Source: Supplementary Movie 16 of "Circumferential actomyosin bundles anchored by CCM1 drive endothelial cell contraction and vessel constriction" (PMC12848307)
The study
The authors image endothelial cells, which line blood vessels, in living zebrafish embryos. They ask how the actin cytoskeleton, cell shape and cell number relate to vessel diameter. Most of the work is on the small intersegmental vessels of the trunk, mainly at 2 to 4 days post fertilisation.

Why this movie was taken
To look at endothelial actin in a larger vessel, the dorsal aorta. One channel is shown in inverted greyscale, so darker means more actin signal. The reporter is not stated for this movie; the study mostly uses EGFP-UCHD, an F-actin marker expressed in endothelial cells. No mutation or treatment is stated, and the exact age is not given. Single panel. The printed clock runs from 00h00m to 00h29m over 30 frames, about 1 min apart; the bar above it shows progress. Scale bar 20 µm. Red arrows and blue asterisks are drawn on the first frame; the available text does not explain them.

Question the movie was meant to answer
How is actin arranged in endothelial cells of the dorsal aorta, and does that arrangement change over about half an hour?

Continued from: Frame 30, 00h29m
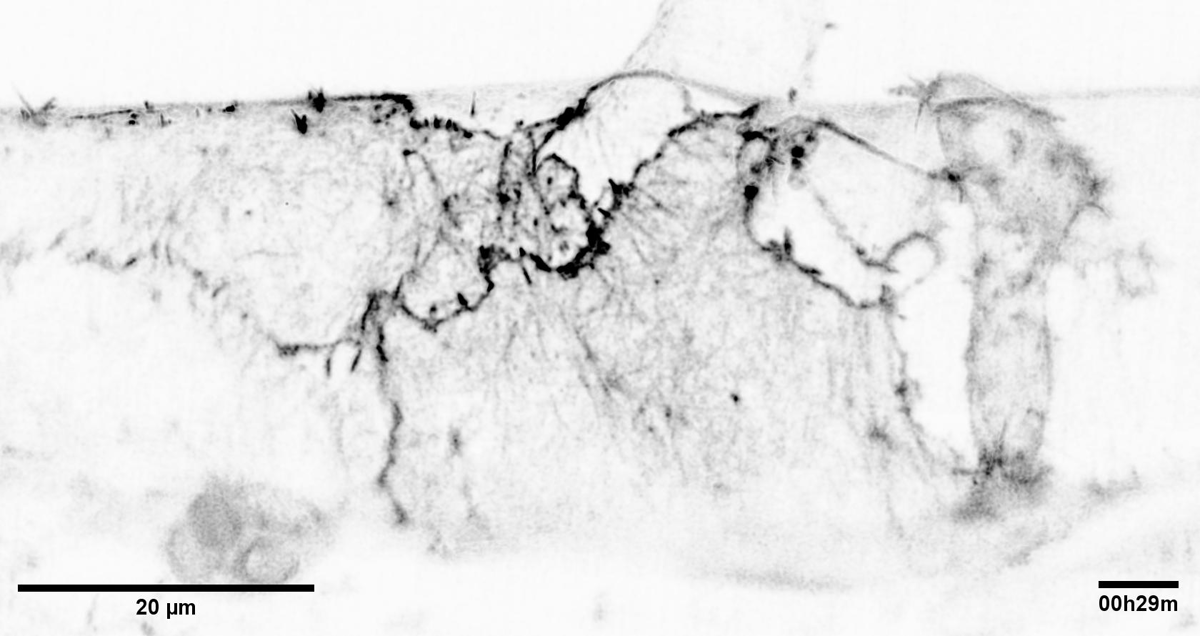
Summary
The endothelial cells of the dorsal aorta keep most of their actin (probably EGFP-UCHD) at dense cell borders, with a faint cortical mesh, thin bundles and compact foci across their faces. The broad layout of borders lasted 29 minutes, but its fine structure kept changing. The border beside the node straightened by 1–2 min, looped again by 9, straightened by 15, loosened by 19, tightened by 23 and was scalloped again by 27. Patches and fans of actin filled gaps along borders and then condensed, one at the upper border lasting only 1–2 min around 11 min. Alternating junction-based protrusion and actomyosin contraction would explain this, though neither junctions nor myosin are labelled. In the broad cell, a focus formed by 2–3 min, was an aster at 7–10 min and stretched into strands at 18–19 min; a fan of bundles then grew at 20–23 min and was largely dismantled by 27, leaving a bent strand tied to a second, weaker focus. The focus in the small cell lasted all 29 minutes. Above the node, an actin ring closed at 23 min, opened and elongated, then pinched into two lobes by 29.

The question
The movie answers this partly. Actin is arranged as strong, irregular borders, a cortical meshwork, foci, and thin bundles biased across the vessel axis where they are clearest, with others slanting or arching; the mesh between shows little preference. This agrees with the movie's title, which names circumferential bundles. The arrangement changes in detail: borders persist as a network while their texture and many bundles turn over within minutes. The clearest comparison is the broad cell at 15, 23 and 29 min, where a focus gives way to a steep fan and then to finer, splayed strands. Beneath the rounded pale area, however, bundles across the axis were present from start to end, and one held its place from about 18 min. Circumferential order can thus outlast many of its strands. One vessel region viewed from one side, with the reporter and age unstated, cannot show whether this is typical or affects diameter.

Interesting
First, the border beside the node alternates between scalloped and straight over roughly 5–10 min. Junction-based lamellipodia elsewhere in the zebrafish had a median duration of 6 min and recur in its dorsal aorta, where a ratchet that moves cells over one another was proposed (PMC6119192). I am confident of the alternation here, less so of that mechanism or any regular period. Imaging VE-cadherin and myosin with actin, with Arp2/3 or ROCK inhibition, would test it.

Second, actin foci outlast many of the strands around them: the small cell's for the whole movie, the broad cell's main one for about 16 min before it stretched into bundles. They may be hubs where bundles meet and renew. A companion aortic movie, titled as converging actomyosin asters, shows two foci merging within about 13 min, so actomyosin clusters are the likeliest identity; Arp2/3-driven asters (PMC5316839) or adhesions remain possible here. I am confident that they persist, moderately sure what they are, and unsure that they organise bundles. Myosin and paxillin or talin reporters, and ablation of a focus, would test this.

Third, the upright profile changes outline and repeatedly remakes its filopodia, so it may be a sprout or motile cell beside the aorta. I am confident of its activity, not its identity. Volumetric imaging, longer tracking and lineage or lymphatic markers would settle this.

